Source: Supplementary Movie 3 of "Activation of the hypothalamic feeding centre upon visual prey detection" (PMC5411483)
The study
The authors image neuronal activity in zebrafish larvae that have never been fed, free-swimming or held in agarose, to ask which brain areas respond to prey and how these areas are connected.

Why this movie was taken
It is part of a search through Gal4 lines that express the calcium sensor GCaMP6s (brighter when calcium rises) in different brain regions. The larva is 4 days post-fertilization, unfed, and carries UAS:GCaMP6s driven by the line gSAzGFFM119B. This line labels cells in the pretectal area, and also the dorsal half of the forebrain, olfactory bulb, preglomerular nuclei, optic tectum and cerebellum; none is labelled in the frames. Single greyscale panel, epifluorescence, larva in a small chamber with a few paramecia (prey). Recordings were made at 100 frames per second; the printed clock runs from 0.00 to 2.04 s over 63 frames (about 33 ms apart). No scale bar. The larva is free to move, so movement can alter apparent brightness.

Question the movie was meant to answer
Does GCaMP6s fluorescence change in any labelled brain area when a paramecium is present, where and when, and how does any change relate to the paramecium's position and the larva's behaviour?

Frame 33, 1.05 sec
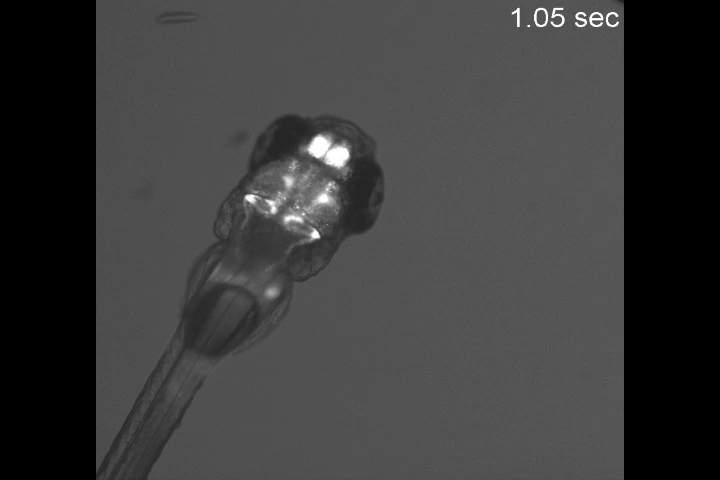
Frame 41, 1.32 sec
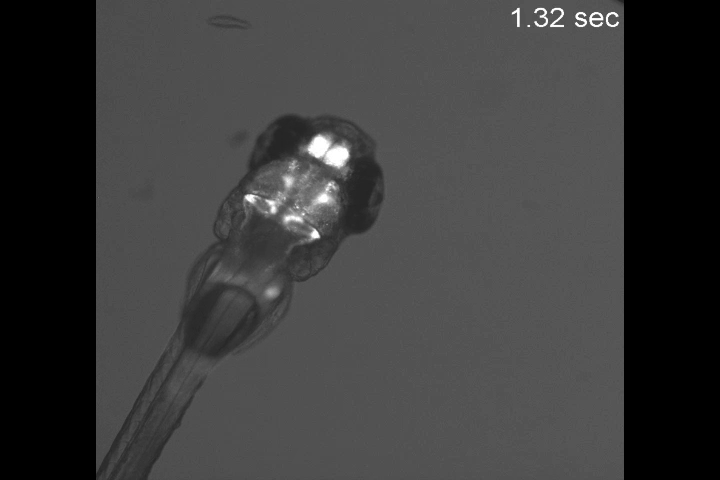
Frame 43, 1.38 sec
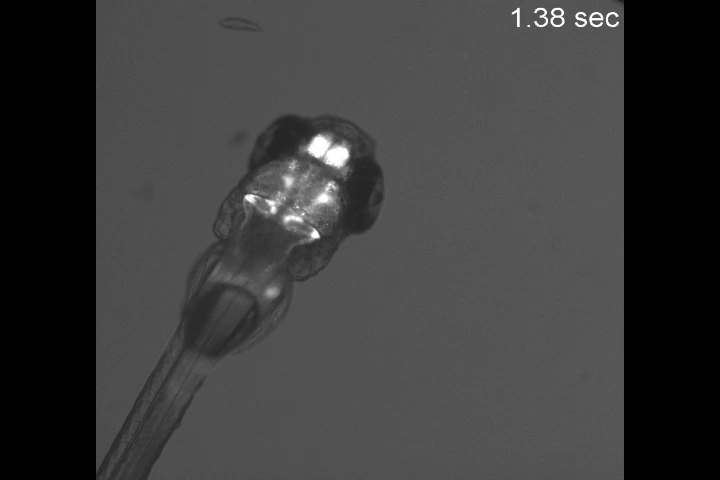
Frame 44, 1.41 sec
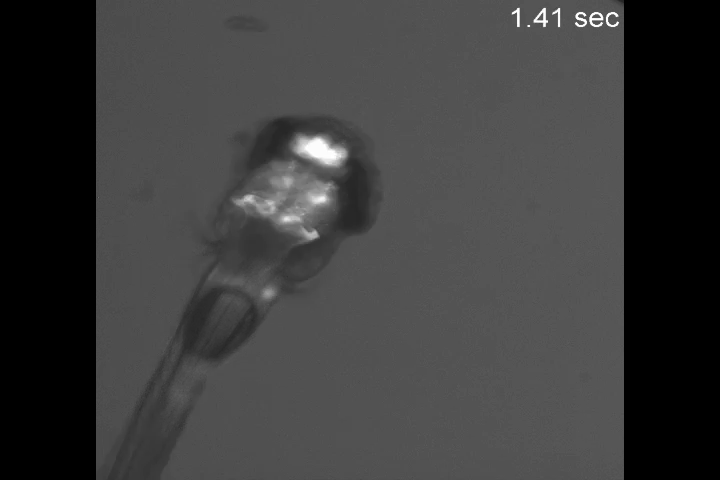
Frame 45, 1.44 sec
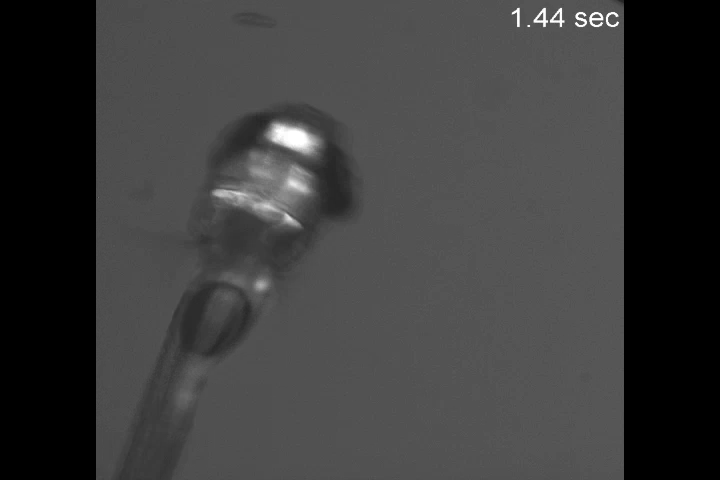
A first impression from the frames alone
The pretectum on the prey's own side joins late, before movement, while the prey is still far to the left. Seen: the left cluster is nearly flat until about 1 s, then reaches roughly 15 percent above baseline by 1.38 s, with a quick last step on both sides. The left bright spot and cerebellar bands do not follow. The prey is still about 60 degrees or more to the left. Established: the crossed retinal projection does not readily explain a response on this side, and some pretectal cells are linked to convergence rather than to sight of prey. Inference: the delayed rise may mark recruitment across the brain or a premotor command for the hunt, distinct from the early right-sided visual response. Scattered light or a slight roll could also contribute.

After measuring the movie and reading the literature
Prey-side pretectum joins late: real, already plotted
In one fish a visual brain area on the same side as the prey brightens later and more weakly than its partner before the fish moves; the paper already plots this, and two of its embedded-fish movies suggest that no hunting movement is needed for the area to join in.

What could not be tested comes first. Whether the late rise commands the hunt needs trials aligned to eye convergence, with and without a hunt, and one-eye stimulation. Neither exists here. This is one event in one larva, and cause and route remain inference.

When a paramecium enters on the larva's left, the right pretectum brightens first, as the crossed visual pathway predicts. The left pretectum, on the prey's own side, joins later and before the body moves. That observation holds. With less than half a pixel of drift, the left cluster climbs 14 grey levels over a baseline noise of 0.19, against 46 on the right. The left is later in 32 of 32 analysis settings, and also when each side is scaled to its own rise. It starts at about 0.8-0.9 s, slightly earlier than the first reader wrote. The peak is local, with no signal midway to the right, so scattered light is a poor explanation. A small shared recovery in the last frames means part of the final step could be common. Both sides steepen about 0.1 s before the bout; the eyes converge only across it. The prey is then 56-66 degrees to the left.

The interpretation is partly supported. A same-side response to prey this lateral is hard to explain by a direct crossed retinal input, so recruitment by an indirect route is reasonable. It need not be a hunting command. In embedded larvae the side opposite the stimulus leads and is larger in five of five events by threshold onset; two are in the movie titled as without convergence and one is a moving spot. Other measures are weaker: one event reverses at 10% of peak and by break-point, and another ties at 25%. These stimuli were also nearer the midline, so the lateral case is not repeated. A bilateral, contralaterally biased visual response is the best reading, at about 65%. A premotor addition stays open at about 20%.

The paper already plots the trace. Figure 2c shows the left lagging the right and both steepening before the missing frames. The text says bilateral activity follows from prey presence alone, and is often larger with convergence. EGFP controls show no average rise before convergence. Hemifield maps show both pretecta responding to both sides, and after unilateral ablation the intact side prefers the opposite field. The lag is not discussed. Related work finds hunt-initiation neurons in nearby pretectum and same-side visual signals in the tectum; one example fish elsewhere lacked a significant same-side pretectal rise.

The finding is real and already printed; only the unproven late steepening is left.

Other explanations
(1) Premotor or hunt-initiation component, mainly the joint steepening at about 1.26 s: about 20%. For: 1 of 1 event, both sides, about 0.1 s before the bout; the paper notes larger signals often with convergence; hunting-initiation neurons are found in nearby AF7-pretectum; the prey was more lateral than in any embedded same-side rise. Against: same-side rises in 2 of 2 events of the movie titled no convergence; visual drive was also increasing as the prey moved frontally. The needed comparison has not been run.
(2) Scattered light from the right: under 5%. No signal midway, falling ring, left/right ratio changing from about 0.11 to a late slope of 0.45, and a lag after scaling each side to its own rise.
(3) Roll, drift or focus: about 7%. For: sub-pixel drift with paired bright/dark edges on the left, and small shared recovery in the last frames. Against: neighbours flat or falling; averaged EGFP traces show no rise before convergence, though single EGFP traces vary.
(4) Direct view by the right eye: under 5%, prey 56 degrees or more to the left with eyes unconverged (inference from geometry).

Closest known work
Nearest: PMC5411483 (source, opened). Same recording, both traces plotted. Left as new: only a measured lag and joint steepening in one event.
PMC6783268 (opened at passages): hunting-initiation neurons in AF7-pretectum, some lateralised by tail direction, others symmetric. Differs: other line, head-fixed, two-photon.
PMC7561350 (opened at passages): pretectum more active contralateral to prey; in one example fish the ipsilateral pretectum alone showed no significant rise around convergence, which speaks against generality of a same-side rise. Differs: 3.6 Hz, side assigned by amplitude in part.
PMC6884480 (opened at passages): tectal neuropil responds on the stimulated eye's side; commissural intertectal neurons are a candidate route. Differs: tectum, bars, one eye removed.
PMC6557330 (opened at passages): isthmic neurons reach ipsilateral AF7 and both tecta; no same-side prey lag in passages read.
PMC4281881 (opened at passages): AF7 prey pathway; no such comparison in passages read.

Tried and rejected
Scatter, drift, saturation and bath brightness were tested and do not account for the left peak. A fast pre-bout eye movement was looked for and not found. My first claim that all five embedded events agree was narrowed after a sweep: they agree by threshold onset, but one reverses by two other measures and one ties at 25%. The automatic ring finder failed for s5 in a check, so ROI positions were read off the frames. s9 was unusable for timing. Frames 1-3 are near-duplicates, so the baseline is frames 6-14. The prey detector caught the clock at frame 18; discarded.

